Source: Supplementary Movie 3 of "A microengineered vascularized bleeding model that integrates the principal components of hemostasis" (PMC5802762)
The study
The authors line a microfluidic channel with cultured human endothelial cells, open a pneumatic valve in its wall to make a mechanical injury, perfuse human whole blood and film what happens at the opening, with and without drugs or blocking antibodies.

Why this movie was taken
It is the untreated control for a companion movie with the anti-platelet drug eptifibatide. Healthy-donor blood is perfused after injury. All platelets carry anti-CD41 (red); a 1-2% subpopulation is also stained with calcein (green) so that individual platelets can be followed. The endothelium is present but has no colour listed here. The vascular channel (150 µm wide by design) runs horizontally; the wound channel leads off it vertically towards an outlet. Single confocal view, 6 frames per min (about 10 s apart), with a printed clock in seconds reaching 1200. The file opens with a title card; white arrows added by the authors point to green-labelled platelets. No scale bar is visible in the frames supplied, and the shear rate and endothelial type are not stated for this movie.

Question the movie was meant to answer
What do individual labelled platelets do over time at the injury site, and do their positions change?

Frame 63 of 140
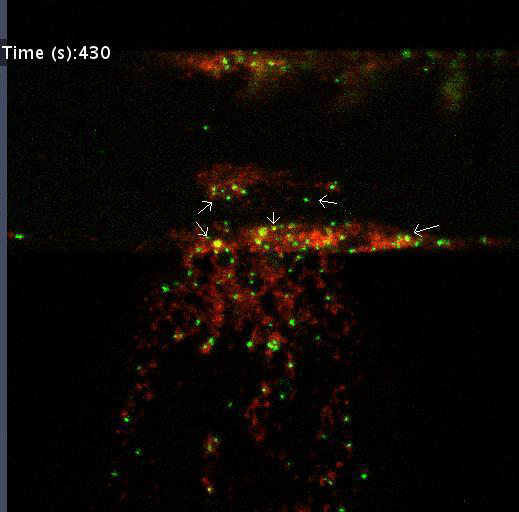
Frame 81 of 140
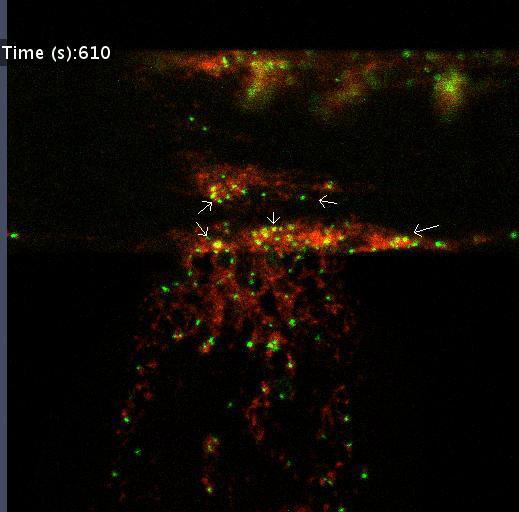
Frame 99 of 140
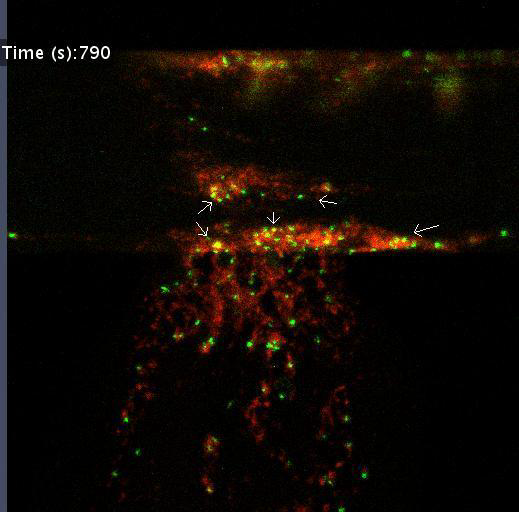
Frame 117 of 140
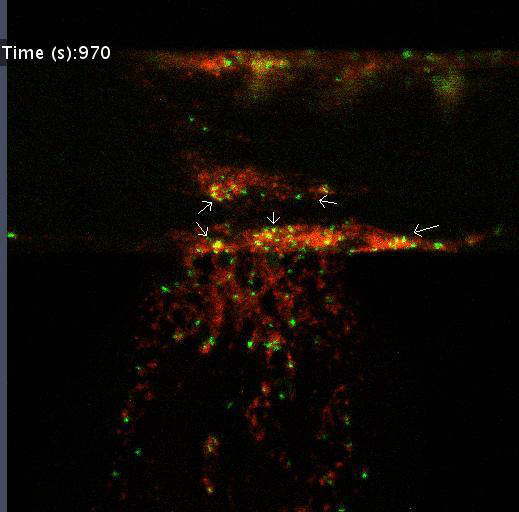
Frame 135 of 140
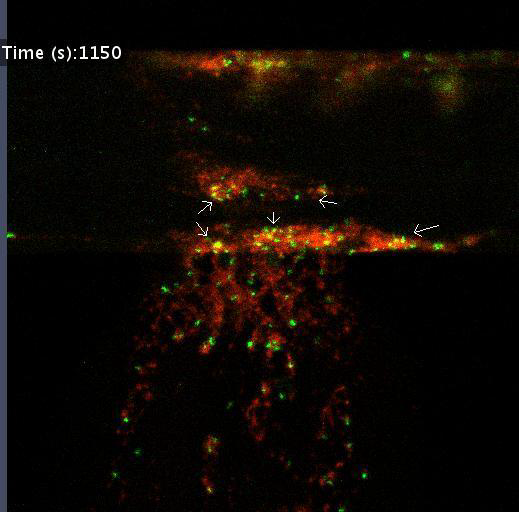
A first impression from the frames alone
Moving platelets on both sides of the wound shift upstream, including one that leaves the wound. Frames: the isolated tracer on the upstream wall moves about 10 µm away from the wound, the downstream margin moves toward it, and the arc's thin end moves the same way, while deep tracers stay fixed, so whole-field drift is excluded. Inference: contraction toward the plug cannot explain the upstream tracer. A shared upstream direction could come from elastic recoil of structures first stretched by flow as flow falls, or from endothelium migrating or retracting upstream. Either could also contribute to the motion read as platelet contraction.

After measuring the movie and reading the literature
Platelets upstream of a wound also shift upstream
In one movie of blood clotting at an artificial vessel wound, the clot's downstream tail draws in against the blood flow, and one labelled platelet and three faint platelet clumps on the wall upstream of the wound also creep about 3 to 12 micrometres further upstream, away from the wound, for a reason the movie cannot settle.

What cannot be tested here comes first: flow was not measured, the endothelium is unlabelled, and no other untreated movie has single-platelet tracers. The motion is seen; its cause is inferred.

The first reader saw a labelled platelet on the wall upstream of the wound move away from it. This is real. It lands at frame 48, rests seven frames, then travels about 12 µm upstream while slowing. Thirty-six labelled platelets deep in the wound channel shift by a median of 0.1-0.2 pixel, so drift is excluded.

The tracer is not alone. It lands on the downstream side of a red clump at the left image border, and three of five red features between it and the wound creep upstream by about 3 to 10 µm. The two beside the wound edge stay still. So four of six upstream objects move away from the wound, and a still zone separates them from the plug. Downstream, all eight wall tracks move upstream. Over the wound itself, 29 tracks have no common direction along the channel.

Could falling flow release stretched structures? Flowing tracers do vanish after about frame 70, upstream too, while they are detected to the end in the eptifibatide movie. Flow may have dropped, though loss of labelled platelets could look alike. But motion begins 15 to 35 frames earlier, a long streak at frame 56 shows blood still running, and a clump arriving late downstream moves late. Recoil is unlikely to start the motion; a share is not excluded.

The best reading, at about even odds, is ordinary: platelets stick to the downstream side of small clumps, the clumps contract, and free ends move toward the anchored upstream part. One measurement speaks against its simplest form. Over frames 70-139 the upstream objects move nearly alike, the leftmost most, which looks more like a sheet or strand being drawn upstream than shortening onto one anchor at the left border. Stained endothelium in Movie 1, a different sample, barely moves.

The shift appears in none of three other movies opened. In the Movie 2 control, clumps upstream of the wound move in mixed directions, the near-wall ones slightly toward it. Eptifibatide shows no comparable motion, but has no tracer on the far upstream wall.

The paper already states that platelets are displaced against the flow and calls it contraction; its Fig. 2 shows no tracks. Separate contraction of aggregates is known (PMC9192180). What remains is a caution from one movie: motion against flow is not always motion toward the wound. Labelled endothelium, measured flow, a wider upstream field and a myosin inhibitor would decide.

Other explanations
1. ENDOTHELIUM OR A SHARED STRAND DRAWN UPSTREAM, CARRYING PLATELETS (about 30%). For: the four upstream objects move by similar amounts at frames 70-139, as a sheet or strand would; torn endothelium near the wound is plausible. Against: features nearest the wound edge (x=142, 174) do not move; Movie 1 endothelium is nearly static, but that is another sample. Untested here, as there is no endothelial channel.
2. ELASTIC RECOIL AS FLOW FALLS (about 15% as main cause). For: flowing tracers disappear after about frame 67-74, upstream too, so flow may really have dropped or stopped; loss of labelled platelets, bleaching or poorer visibility could look the same. Against: motion starts at frames 38-54, 15-35 frames before streaks vanish; a long widely spaced streak at frame 56 shows flow continuing while tracers already move; one late arrival moves late. Methods state a syringe pump. A gradual earlier fall is not excluded because dash spacing could not be measured reliably.
3. CRAWLING OF SINGLE PLATELETS (about 3%). Against: red features and tracer move alike and slow down.
4. STAGE OR FOCUS DRIFT, DEVICE DEFORMATION (about 2%). Against: 36 still deep tracks and a still part of the opposite wall.

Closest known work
Nearest for the motion: PMC5802762, the source (opened by passages): same upstream displacement of plug platelets, read as contraction; objects upstream of the wound are not reported in what was read.
Nearest outside paper: PMC9192180 (opened by passages): clots on a collagen strip contract after flow is stopped, scored as global clot length along flow and as local shrinkage of separate aggregates. Same: separate aggregates contract on their own. Differs: no wound, no endothelium, no direction relative to a wound in the passages read. It also shows that contraction is readily seen once flow stops.
PMC6499828 (opened by passages): microclots contract at about 1.7 µm/min; supports speed only.
PMC7368055 (opened by passages): thrombus contraction scored under flow, no direction found.
PMC10877441 (opened by passages): myosin inhibition and platelet contractility, no upstream displacement found.
PMC5668372 (not opened, abstract): single platelets pull on fibrin fibres; possible mechanism.
Left as new: only that, in one movie, 4 of 6 objects on the wall upstream of the wound move away from it. The searches of open titles and abstracts returned no paper on this.

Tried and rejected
Whole-field drift: rejected with 36 deep tracks. Landing slide: the tracer rests 7 frames before it moves. Flow speed from dash spacing: mostly flicker and noise, not used; counts of long streaks used instead, though short events in Movie 4 include noise. Single flow-fall trigger: onset too early and one late arrival moves late. A single anchor at the left edge with uniform contraction: not supported by the displacement order. Template tracking in Movie 2: jumps such as -11 px look like tracker errors on growing clumps and were not counted. The +10 px track at x=259, y=228 was not analysed further. The fit for the far downstream clump (tau 444 s) is poorly bounded because it enters from outside the image.

